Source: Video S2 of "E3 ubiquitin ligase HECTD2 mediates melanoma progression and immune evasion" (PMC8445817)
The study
The authors overexpress HECTD2 in human and mouse melanoma cell lines and test what it does to the cells in culture, to tumours in mice and to immune responses.

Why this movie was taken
It is live imaging of cultured mouse HCmel31 melanoma cells, a line with low HECTD2 of its own. Three rows, labelled in the frames, with four fields of view each: top (white frames), parental HCmel31; middle (yellow), HCmel31 clone 1 overexpressing mouse HECTD2 by retroviral transduction; bottom (orange), clone 1 overexpressing a cysteine-to-alanine mutant predicted to lack catalytic activity (labelled C743A in the movie, C742A in the text). Images are greyscale, probably label-free quantitative phase from the Livecyte system used in the paper, where brightness would relate to dry mass; the caption does not confirm this. The printed clock, read as days:hours:minutes:seconds, runs from 0 to 2 days 1 h (49 h), so about 10 min per frame. Scale bar 200 µm.

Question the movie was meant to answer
Do the three cell populations differ in growth over time, and if so, how?

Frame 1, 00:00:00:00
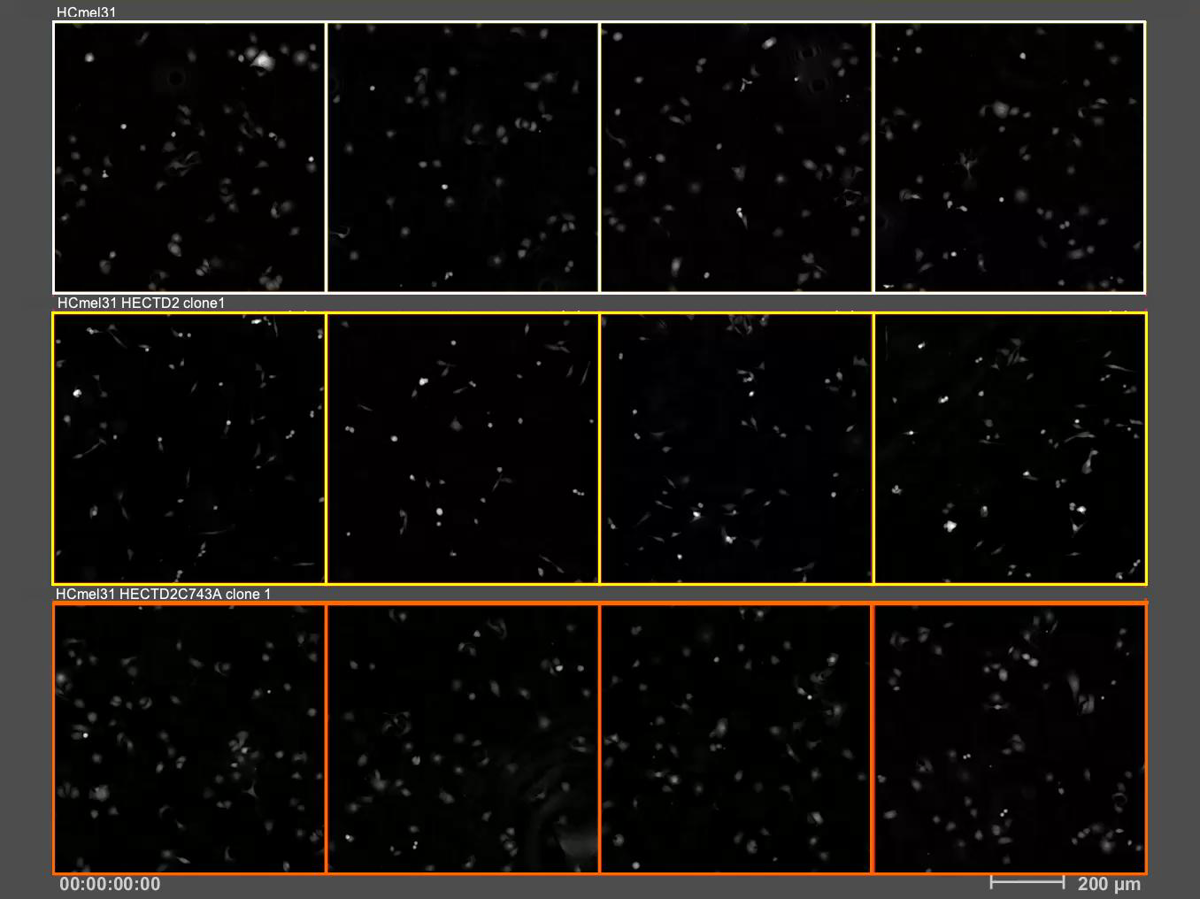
These are mouse melanoma cells growing as a sparse adherent culture, where population size depends on how fast cells divide, how many die and how well they stay attached. HECTD2 is a HECT-type E3 ligase: enzymes of this family take ubiquitin from an E2 onto a catalytic cysteine, then pass it to a substrate protein, changing that protein's stability or activity. Replacing the cysteine with alanine should block this transfer while leaving the rest of the protein, so the three rows ask whether extra HECTD2 changes growth and whether its ligase activity is needed.

At time zero all three populations are well below confluence, with free space around nearly every cell, so contact and crowding should not yet limit division. Parental and mutant cells are mostly broad, polygonal or rounded and faint. Many HECTD2 cells are narrower and spindle-shaped, with some compact bright cells and clumps; if brightness follows phase, these are thicker, perhaps rounded for mitosis, loosely attached or dying, which one frame cannot separate. The shape difference could reflect ligase activity or clonal variation. The HECTD2 fields also start with somewhat fewer cells, so growth has to be judged as increase relative to each row's own start, not by final crowding alone.

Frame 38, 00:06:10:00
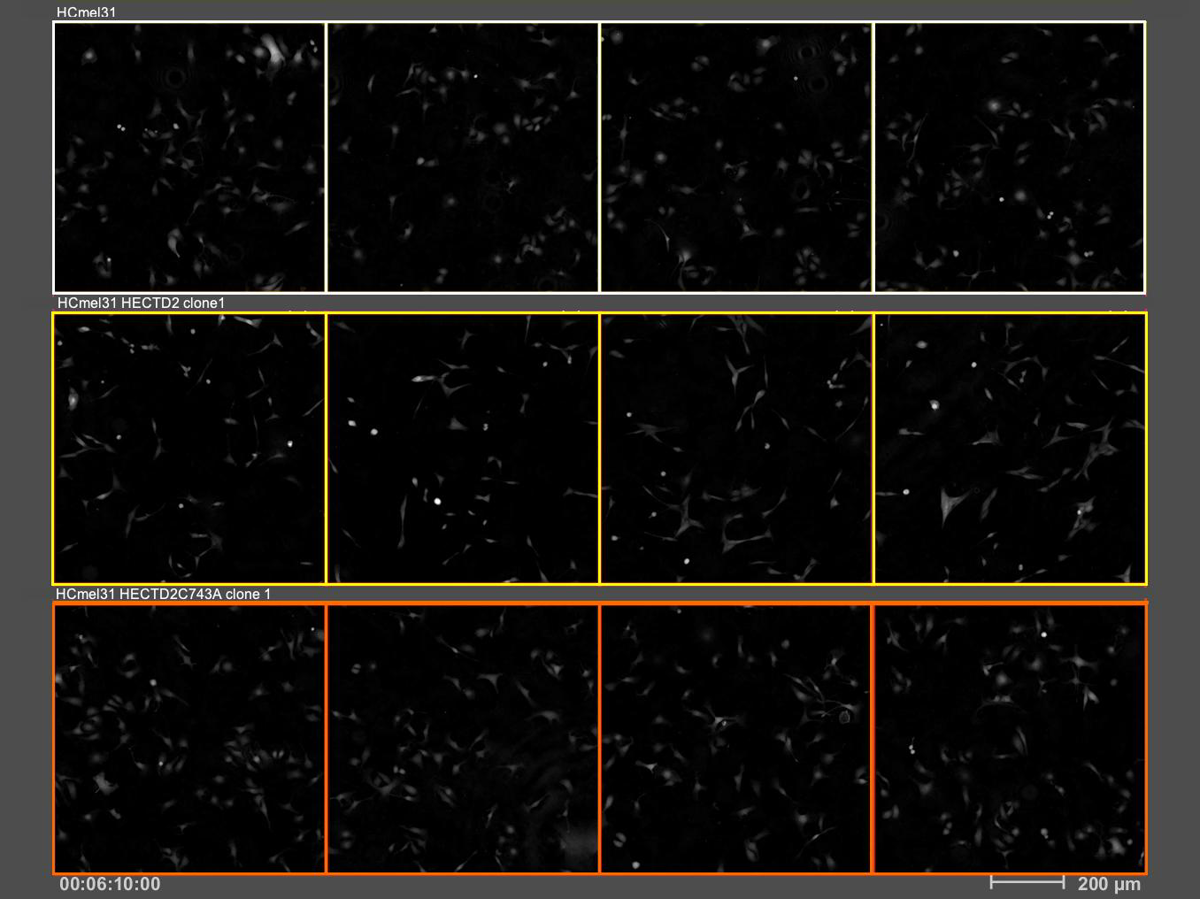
Over these six hours the cells mainly settle and spread, as though completing attachment after plating. Spreading depends on integrin adhesions gripping the substrate while actin protrusions extend the edge. HECTD2 cells change most: many short spindles lengthen into larger, angular shapes with two or three processes, and one bright, lobed clump flattens progressively into a broad triangle, which may be one large cell or several packed together. So at least some of the compact material I listed as possibly mitotic or dying was viable and simply not yet spread. Parental and mutant cells also become more angular and extended, but mostly stay smaller.

Some division is probably under way in all rows, since close pairs of bright, round cells appear and fade within an hour or two, as expected of mitosis and daughters respreading. In all three rows some single round cells stay bright for hours, too long for normal mitosis, and may be dead or poorly attached; they are most common in the HECTD2 fields. Cell counts rise by only about 13 to 20% in every row. The total HECTD2 signal, which would follow dry mass if this is phase, rises faster, by about a quarter against about a tenth in the others, although flattening of very thick clumps could contribute. Six hours is probably less than one cell cycle.

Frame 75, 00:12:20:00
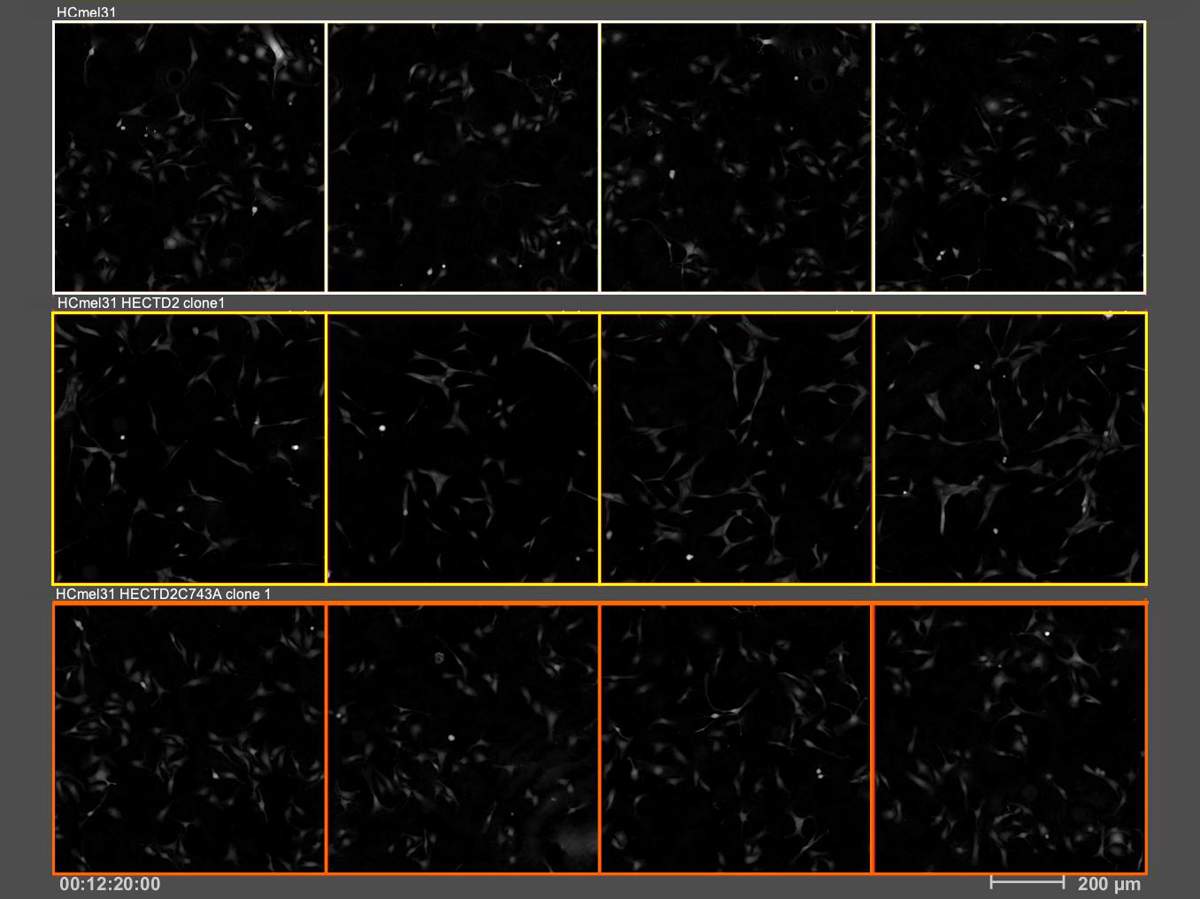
The HECTD2 cells are still spreading and have begun to link up: long processes now touch neighbours, joining many cells into open networks, including a ring around bare substrate. In the fourth field another thick, bright body flattens over about four hours into a faint, angular patch that ends with an internal cleft, so it may be several cells packed together rather than one. Slow attachment therefore continues, and coverage overstates HECTD2 growth because cells gain area without dividing. Parental and mutant cells stay mostly smaller and separate, though some mutant cells grow long, curved processes.

Division is now clearer. Tight pairs of bright, round cells appear and fade within about an hour or two in HECTD2 and mutant fields, as expected of daughters respreading, so HECTD2 cells can complete mitosis. A modest HECTD2 advantage is already emerging: their count rises by about a third in these six hours, against roughly 10 to 20% in the other rows, which brings the three to nearly equal numbers per field. Part of this may be clumped cells becoming separable as they spread, but total signal also rises faster, by 29% against about 12%. Some round cells stay bright throughout the interval in every row, probably arrested, dead or poorly attached, so this behaviour is not specific to one construct.

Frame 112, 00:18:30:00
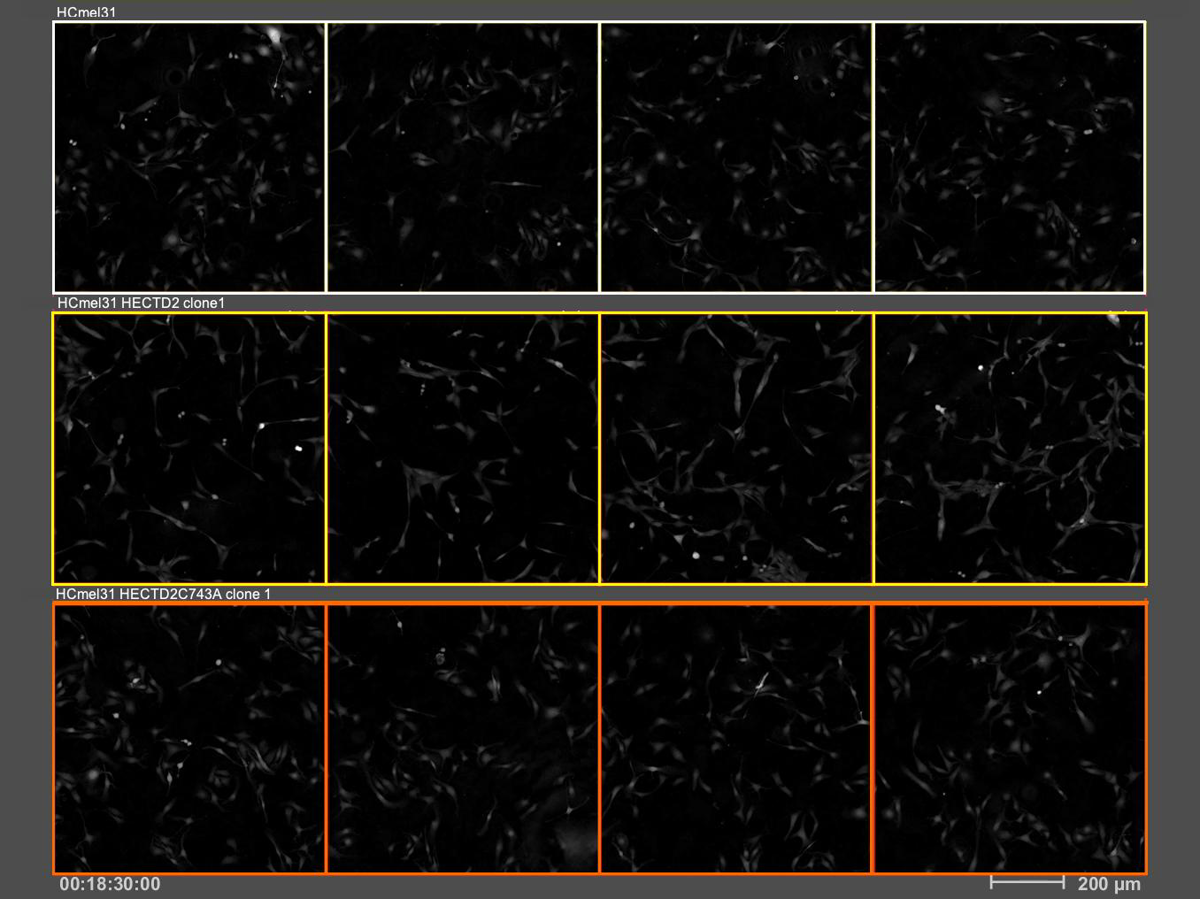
HECTD2 cells are now multiplying as well as spreading, and they overtake the other populations. Their count per field rises by about 40%, against about 15% in the parental and mutant fields, and their total signal catches up with both near 18 h despite the sparser start. Bright, round cells, often in pairs, appear repeatedly along their network and are mostly gone about an hour later, as expected of mitosis and daughters respreading. More small, slender cells then occupy the gaps, especially in the first, third and fourth fields. Parental and mutant fields also show such pairs but fill more slowly.

The HECTD2 network is also remodelling. The ring in the third field opens within about three hours, so its links were temporary, and broad, flat patches form there and in the second and fourth fields, probably cells packing side by side through cell-cell adhesion, migration or local division. In the fourth field, the angular patch that had just flattened breaks up at about 13.5 h into a chain of small cells, some of which round up and form pairs within the next hour. So it was most likely a packed group whose members then divided, and not every large HECTD2 shape is a single cell. A bright clump then gathers from this chain and lasts for hours, too long for one ordinary mitosis, so some of its cells may be poorly attached, arrested or dying.

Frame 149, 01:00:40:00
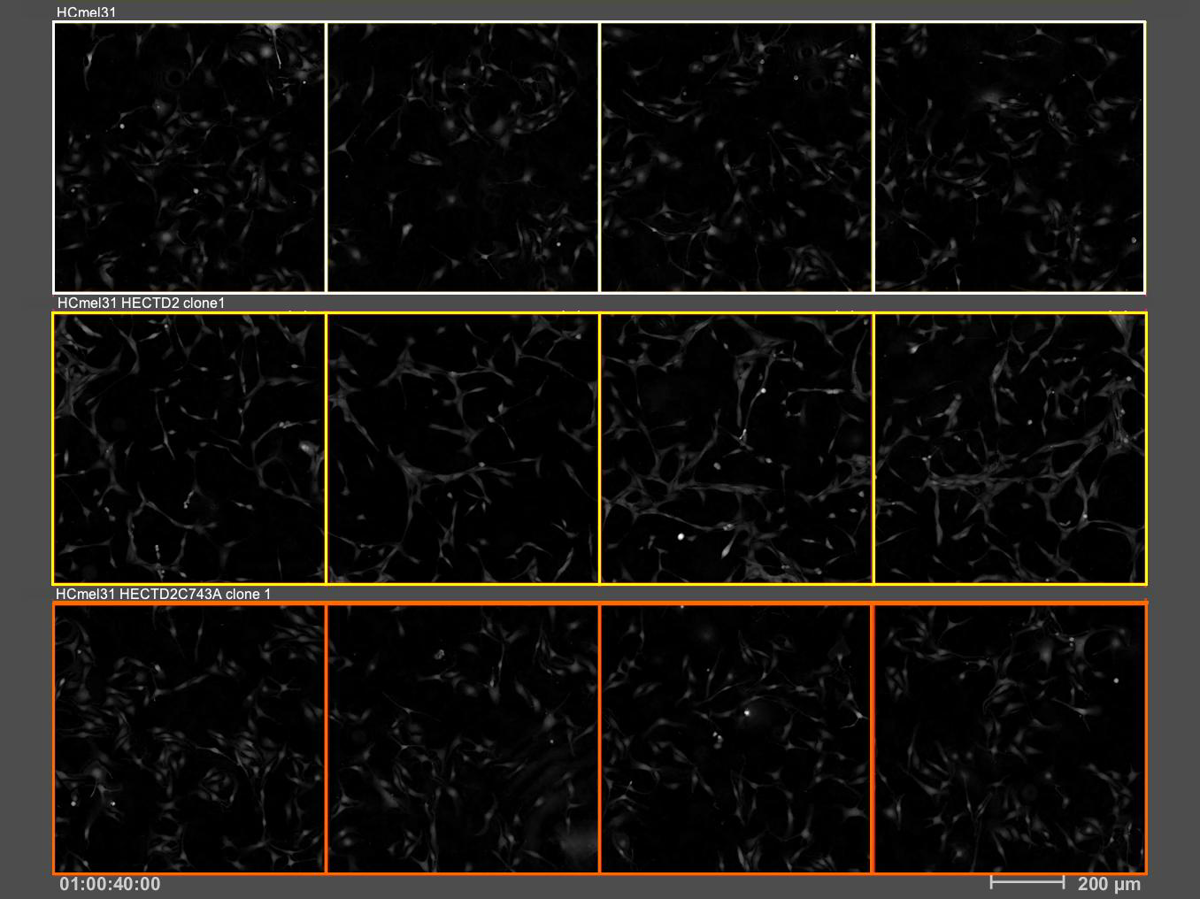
The HECTD2 cells are pulling together into a network of multicellular cords, while small, separate spindle cells multiply in and around its gaps. In all four fields, thin contacts have become broader, branched strands enclosing open substrate, and the dense patch at the lower edge of the third field has drawn out into them. Cell-cell adhesion, contractile tension and migration along neighbours could probably produce this, with division adding cells. Short-lived bright pairs continue, and HECTD2 signal grows by about a third in six hours against about a tenth in the other rows, though cord-forming cells are hard to count.

Mutant cells gather in loose, aligned streams without comparable cords, so the architecture may depend on ligase activity, although clonal differences remain possible.

Rounded HECTD2 cells have different fates. The fourth-field clump dims and elongates after about 22 h, so it probably contained viable, slowly spreading cells. Low in the third field, a cell that has been round and bright since the start finally elongates at about 21 to 22 h and moves toward a strand, so even a day of poor spreading can be reversible. Just above it a spread, triangular cell rounds up between about 18.7 and 20.3 h, separates into two round lobes at 22.5 h, then within about 40 minutes becomes one round body again. This looks like mitosis with failed cytokinesis, though two overlapping daughters would look similar. It stays bright and round to the end of the interval.

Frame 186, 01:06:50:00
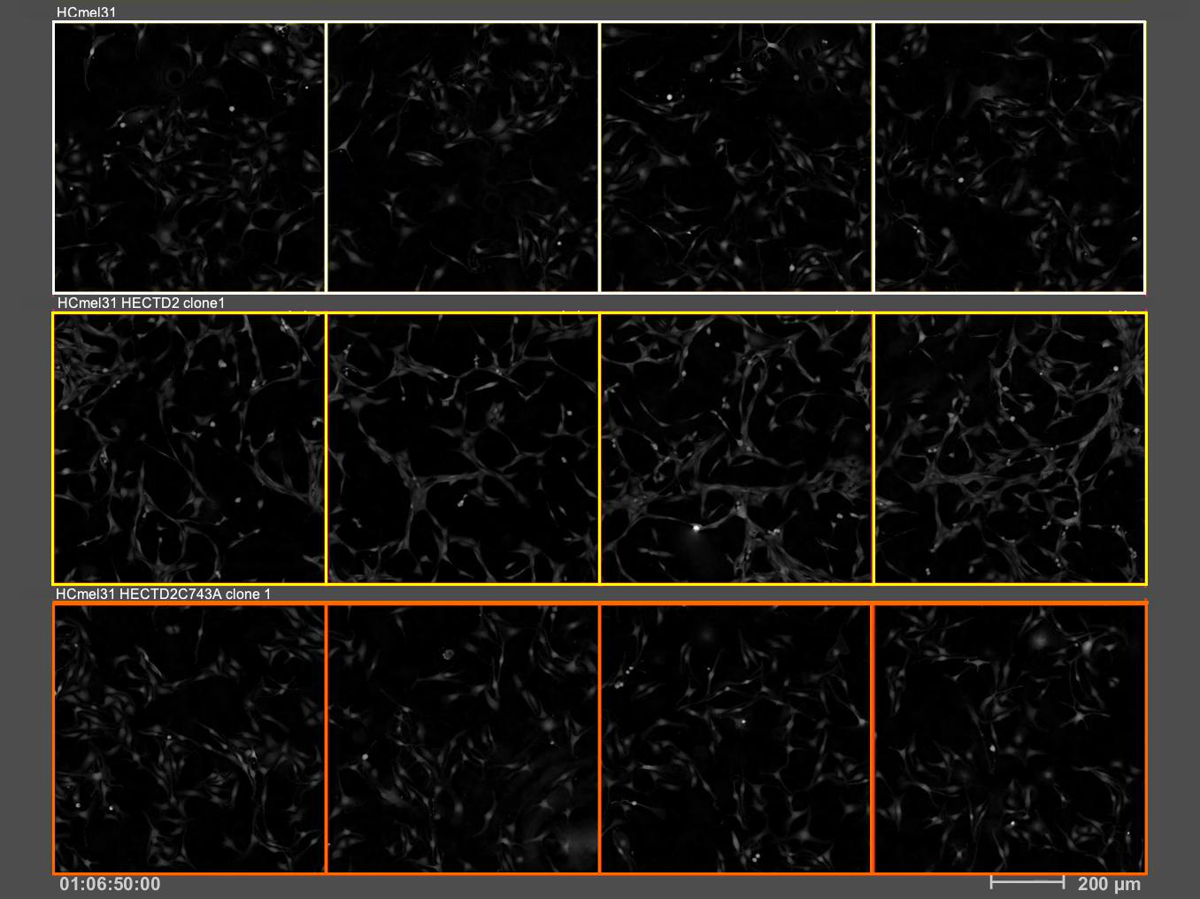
The HECTD2 population is now expanding by division more clearly than the other two. Bright, round cells and tight pairs appear along the cords and in the gaps, mostly clearing by the next hour or two, and by the end they are more numerous by eye than in parental or mutant fields. Because most clear quickly, this probably reflects more cells entering mitosis rather than widespread mitotic arrest, though some small bright bodies may be dying cells. Slender cells increasingly fill the gaps, most clearly in the third and fourth fields.

The cords are also stabilising: the main second-field junction stays in place, while third- and fourth-field strands broaden, probably through local division and recruitment of neighbours. Parental and mutant cells also divide, but fill more slowly and still lack comparable cords.

The round cell low in the third field stays bright but elongates at times and shifts toward a neighbouring strand, ending in apparent contact. It may be alive but poorly spread, or simply being pulled along.

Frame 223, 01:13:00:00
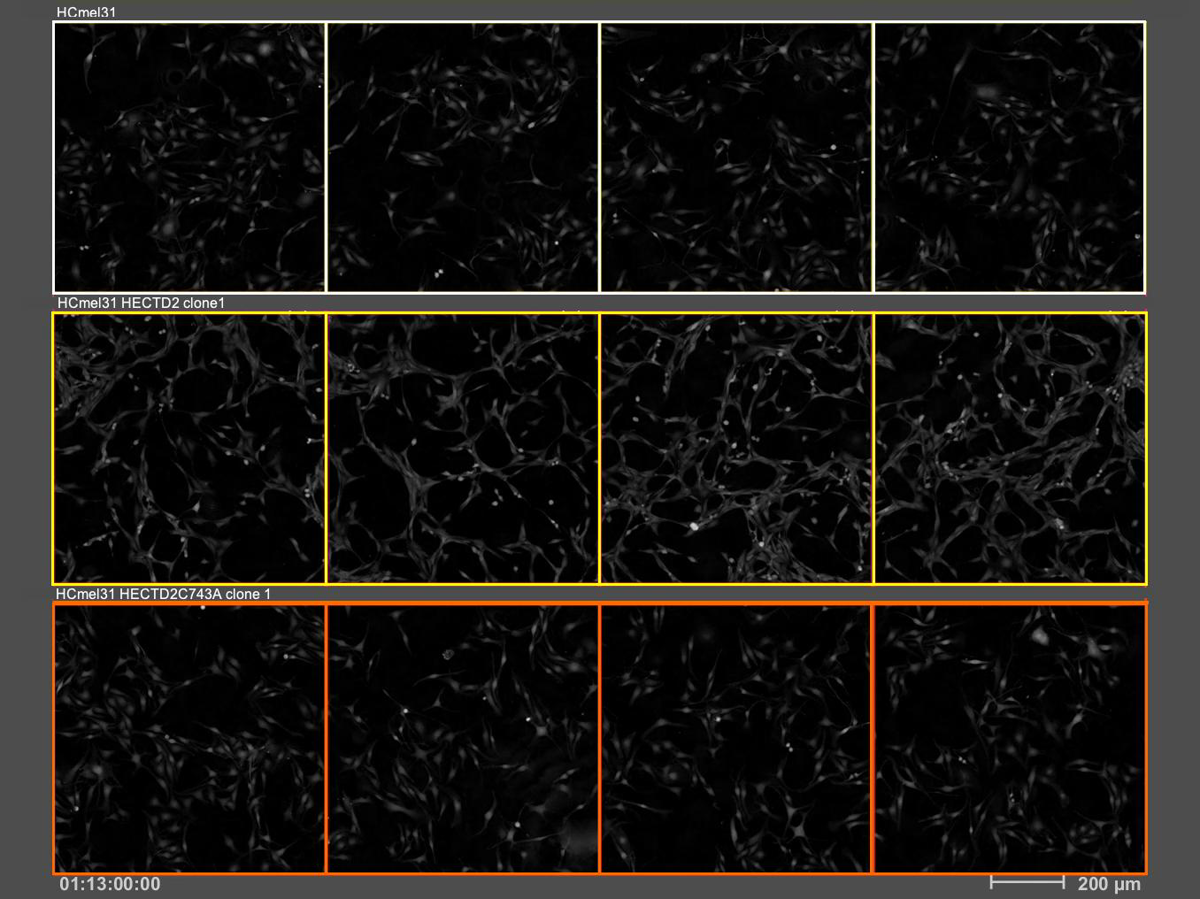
The HECTD2 population keeps expanding, with new cells now subdividing the network rather than only thickening it. In the third and fourth fields, broad strands give way to a finer mesh of branching cords around smaller gaps. Cells probably divide within strands, then bridge open substrate and rejoin neighbours. My earlier view that the cords were stabilising holds for the second-field junction but not for these fields. Round cells and pairs keep appearing and mostly clearing, so division probably continues despite local crowding, although some small bright bodies could be dying cells.

Parental and mutant cells fill more slowly and still lack comparable cords. One large, flat cell in each fourth field rounds up brightly and flattens again within about two hours, with different outcomes. The parental cell is briefly two-lobed but respreads as a single body, so failed division or transient detachment is possible. The mutant cell stays spherical for about 40 minutes, becomes three-lobed, then respreads as a lobed mass. This fits an attempted division into more than two parts, perhaps by a polyploid cell. In other cancer cells, polyploidy after failed cytokinesis favours such multipolar divisions [PMC6721694].

The persistent third-field HECTD2 cell stays bright and becomes elongated or two-lobed beside its strand, without spreading, so its state remains unresolved.

